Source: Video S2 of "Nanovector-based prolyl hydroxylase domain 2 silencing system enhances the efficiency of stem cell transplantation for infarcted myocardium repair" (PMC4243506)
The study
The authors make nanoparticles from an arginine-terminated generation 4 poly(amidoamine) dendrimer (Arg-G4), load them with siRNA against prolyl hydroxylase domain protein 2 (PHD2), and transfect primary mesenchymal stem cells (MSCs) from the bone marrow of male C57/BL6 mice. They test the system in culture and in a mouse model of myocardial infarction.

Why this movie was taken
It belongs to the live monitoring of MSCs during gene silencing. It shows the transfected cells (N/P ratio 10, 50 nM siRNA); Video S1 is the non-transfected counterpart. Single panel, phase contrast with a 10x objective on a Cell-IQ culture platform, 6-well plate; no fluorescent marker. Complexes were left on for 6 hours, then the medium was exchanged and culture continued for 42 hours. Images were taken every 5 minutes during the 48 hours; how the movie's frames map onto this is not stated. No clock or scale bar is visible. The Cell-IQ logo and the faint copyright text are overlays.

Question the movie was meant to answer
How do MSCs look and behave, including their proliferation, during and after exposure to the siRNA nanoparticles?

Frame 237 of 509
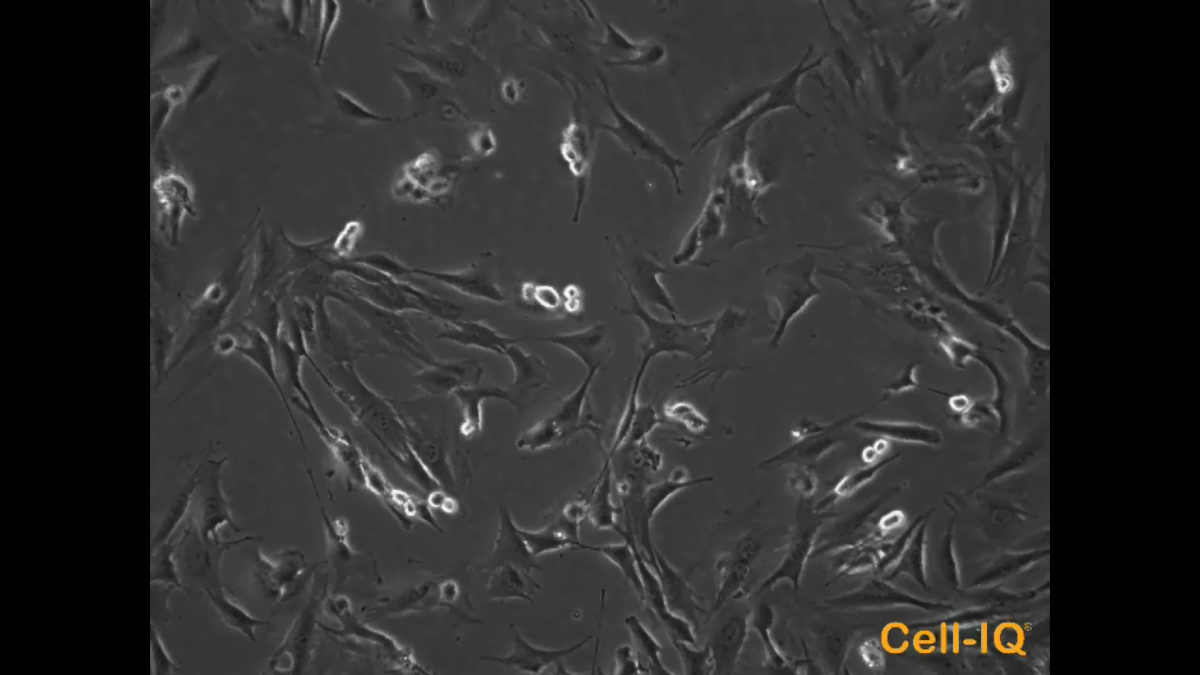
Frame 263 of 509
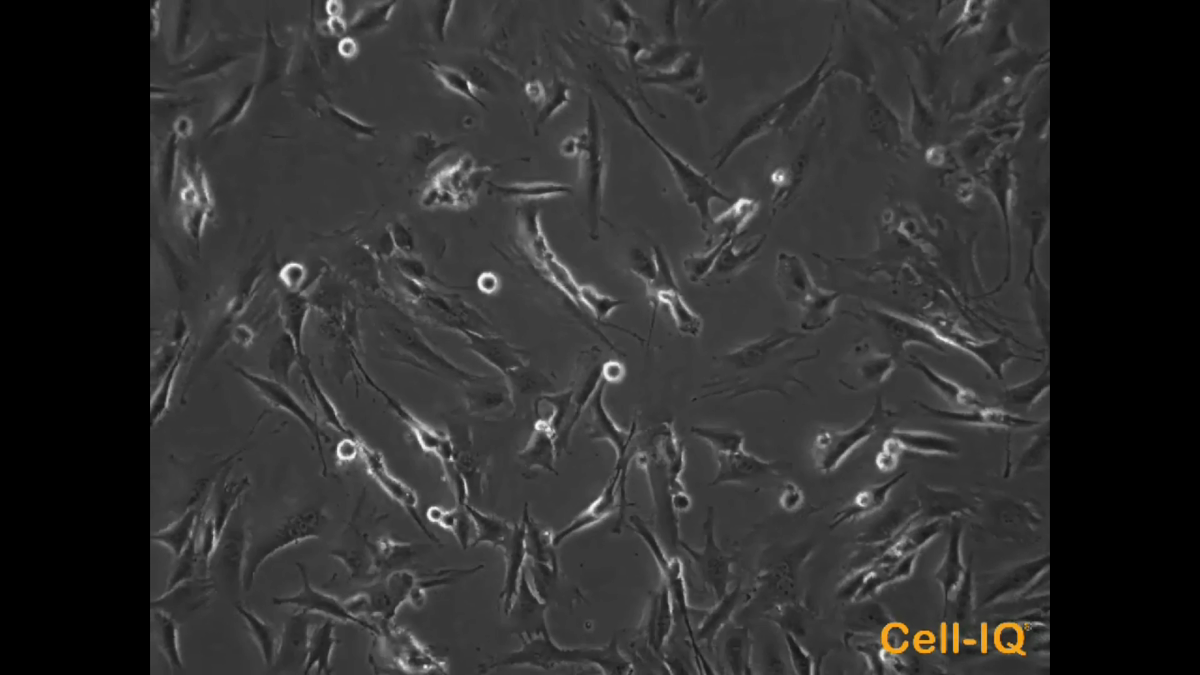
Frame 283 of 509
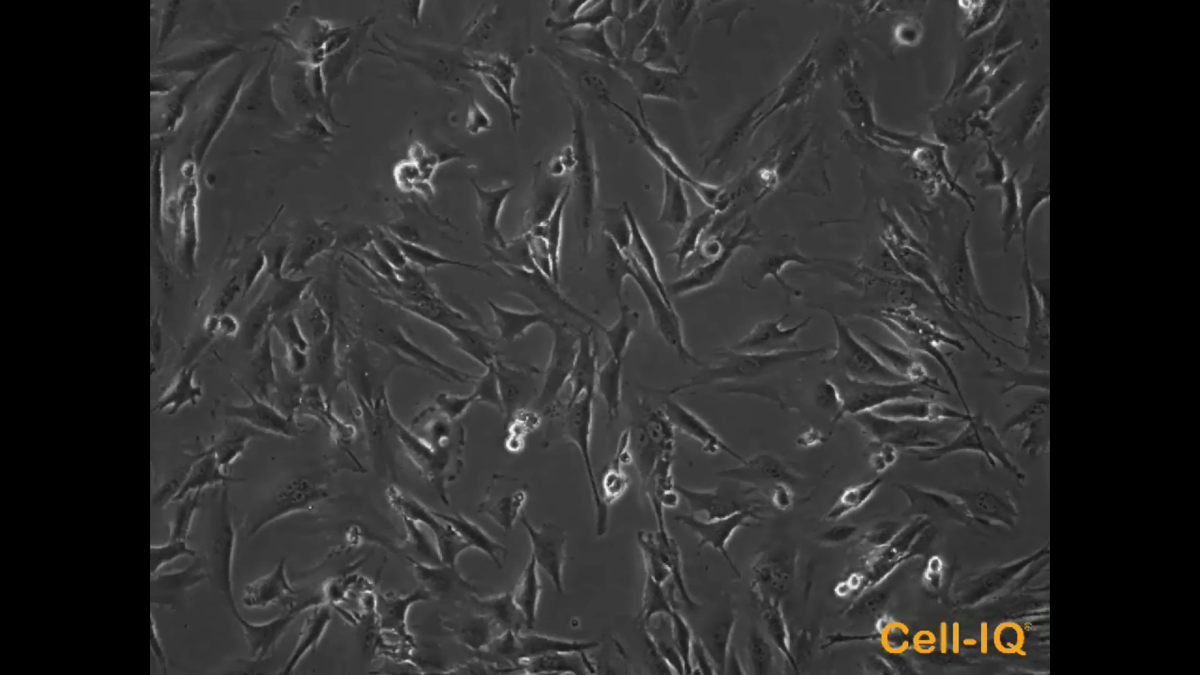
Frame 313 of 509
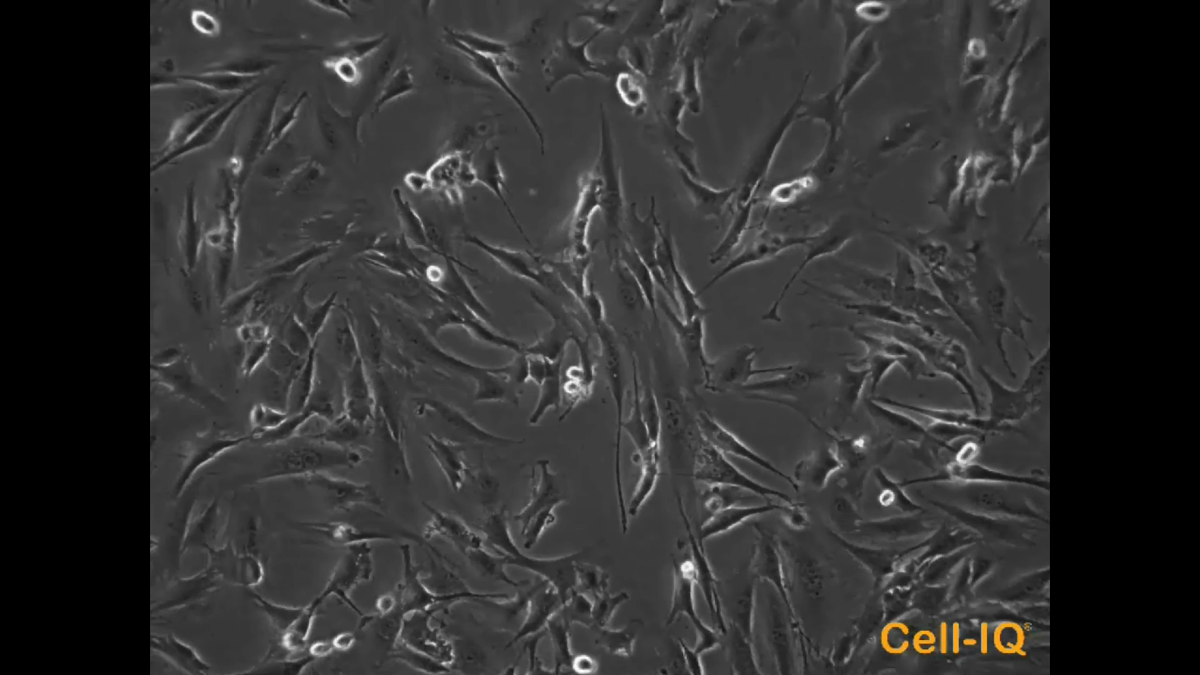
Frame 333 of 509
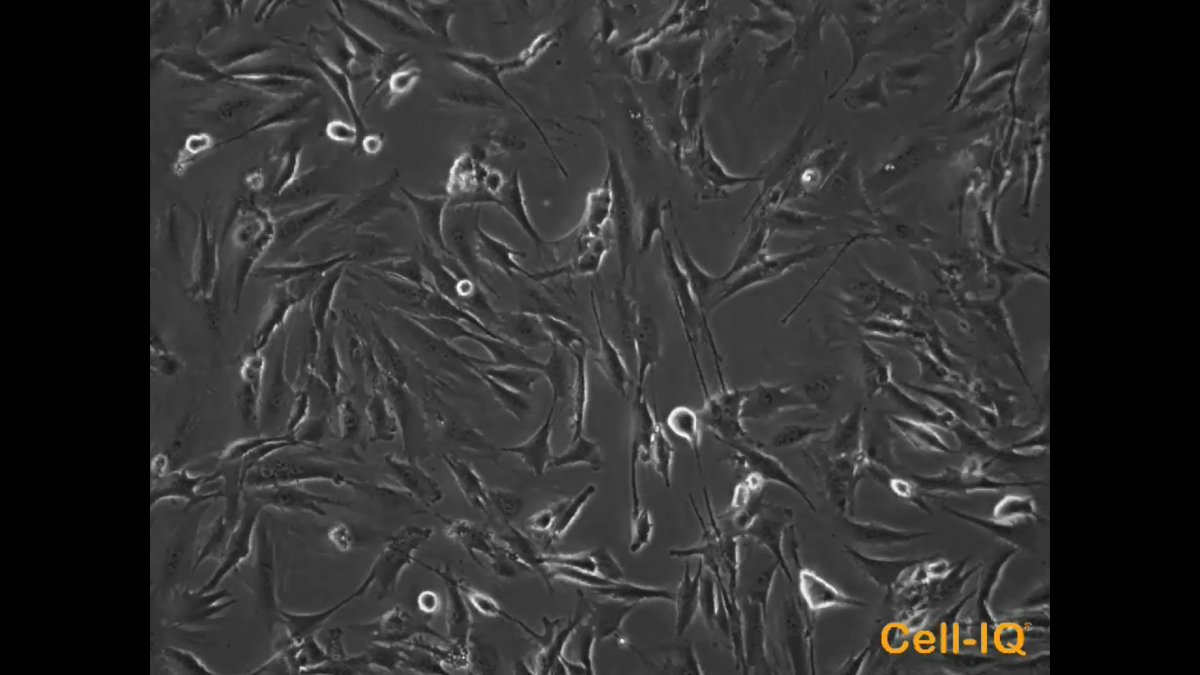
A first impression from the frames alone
Long-lived fan in which spindles radiate from a fixed apex. Seen: from about frames 218-237 cells converge on one point. By 320-477 long spindles fan out from nearly the same place while cells around it divide and move. The notes mention aligned streams but not this focus. Established: crowded spindle cells act like a nematic and carry topological defects; in other cell layers defects can organise flow, density or death. Inference: an early multipolar cell or branching bundle may have seeded an orientation defect that stayed pinned as the sheet filled.

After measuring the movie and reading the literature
A fan of stem cells stays in place
In one field of mouse stem cells, a fan-shaped fault in cell alignment held nearly the same spot for about 20 hours while the cells there were exchanged, and less complete fixed faults occur in untreated cells too.

What could not be tested comes first. Nothing here shows what holds the fan in place, because there is no matrix, traction or substrate image. Whether cells divide or die differently near it is unknown: the bright-object counter also marked ordinary cell edges. There is one fan, in one field.

That fan is real. Spindle-shaped stem cells line up with neighbours, and where differently aligned groups meet no single direction is possible. After repeated images and stage offsets were removed, the alignment field has such a point, a comet-shaped (+1/2) defect, at the apex. It was followed for 22-23 h with rms wander of 27-29 pixels and a nearly constant direction. In frames 301-490 its core was within 60 pixels of one point in 52 of 54 images, drifting about 2 pixels per hour in x and in y. A synthetic comet was recovered correctly, and the same position in the untreated movie was empty. Larger loops and heavier smoothing weaken the signal, and a partner defect sometimes lies close by.

The pattern outlives the arrangement of its cells: apex texture is lost within hours, and close-ups show tips and arching cells exchanged. Cells were not tracked by identity.

The first reader dated the focus to frames 218-237. The defect itself becomes continuous only at 265-280, when coverage by a rough threshold was about 0.65. The idea of an early seed gains partial support: orientation in frames 1-60 already resembles the late fan, 0.72 against at most 0.54 at displaced positions. Yet the whole-field match then was weak and the untreated movie showed none. Inherited layout is therefore plausible at this site, not a rule, and one founder cell is not demonstrated.

No organising role was found. Local motility was ordinary, and no systematic defect motion along the axis was detected.

Treatment is not implicated. Other near-fixed sites reach 87% in this field and 85% in untreated cells over 17.7 h, against 100% for the apex; one field per condition cannot separate them.

The source paper's text and Figures 1, 3 and 4 report design, transfection, viability, proliferation and apoptosis, not alignment. Stationary comet defects with moving cells are published in muscle-cell sheets, with deposited matrix implicated (PMC10019763; PMC13594122), and comet defects in human marrow stem-cell layers (PMC10977694). What remains new is one residence time in primary mouse stem cells, starting before the sheet was full. This is a new case of a known kind.

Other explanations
1. Early layout (first reader's seeding idea), about 0.4 as a contributor in the broad sense of inherited orientation; about 0.1 for one multipolar founder cell. For: early-late match 0.72 at the apex, and whole-field memory 0.44 against 0.08 +/- 0.09 by frames 130-200. Against: whole-field match in frames 1-60 is weak (0.27 against 0.10 +/- 0.12), S1 has none (-0.12 against 0.13 +/- 0.10), the charge is not continuous before 265-280, and the broad cell is replaced.
2. Scratch, deposit or patch, about 0.05: no mark in the median of images 1-60; invisible patches not testable.
3. Drift, repeats or smoothing, under 0.03: corrected and robust at 20-40 px; S1 position empty.
4. Nanoparticle or siRNA effect, about 0.05: similar sites in S1; 1.00 against 0.85 and 1 field each cannot decide.
5. Same stationary cells throughout, about 0.05: texture turnover and visible exchange oppose it; cell identities were not tracked.

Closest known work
PMC10019763 (opened; nearest): in C2C12 sheets some +1/2 defects are stationary (<10 um/h, tracked back up to 15 h) while cells still move; linked to cell-made matrix, and 14 of 15 became crisscross bilayers. Same: fixed comet defect with moving cells. Differs: after confluence and another cell type; bilayering not tested here.
PMC13594122 (opened): some myoblast +1/2 defects stable for a whole experiment, stabilised by matrix remodelling. Differs: fusing muscle cells.
PMC10977694 (opened): human bone-marrow MSC swirls with +1/2 and +1 defects and dense clusters, 14-day time-lapse. Same cell type and defect type; the passages read give no residence time of a single defect.
Left as new: one residence time for one +1/2 defect in primary mouse MSCs, fixed while coverage was still about 0.7.
Abstract only: PMC7719137, PMC10372565, PMC12247727.

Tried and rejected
Stage or repeat artefact: rejected. Unique to transfected cells: not supported. Visible scratch: none seen. Early-layout memory as a general rule: failed in S1. Systematic +1/2 self-propulsion: none detected (-0.6 +/- 0.57 and -0.23 +/- 0.67 px/h along the tail, naive errors; 40 px matching limit may miss fast defects). Low apex speed by optical flow (12th percentile): discarded, flow unreliable at 20-min steps; texture test gave ordinary motility. Division/death near the apex: withdrawn as untested. Counts near +1/2 defects were not raised (0.74 against 0.94 +/- 0.14; S1 0.46 against 0.50 +/- 0.06), but the overlay shows the counter also marks spindle edges, so this null does not count. Creation as a tight +1/2, -1/2 pair: not shown; nearest -1/2 was 63 px at frame 280 and 147 px at 294. Director overlay in a check was drawn mirrored and not used. A check gave no output; rerun as a check.

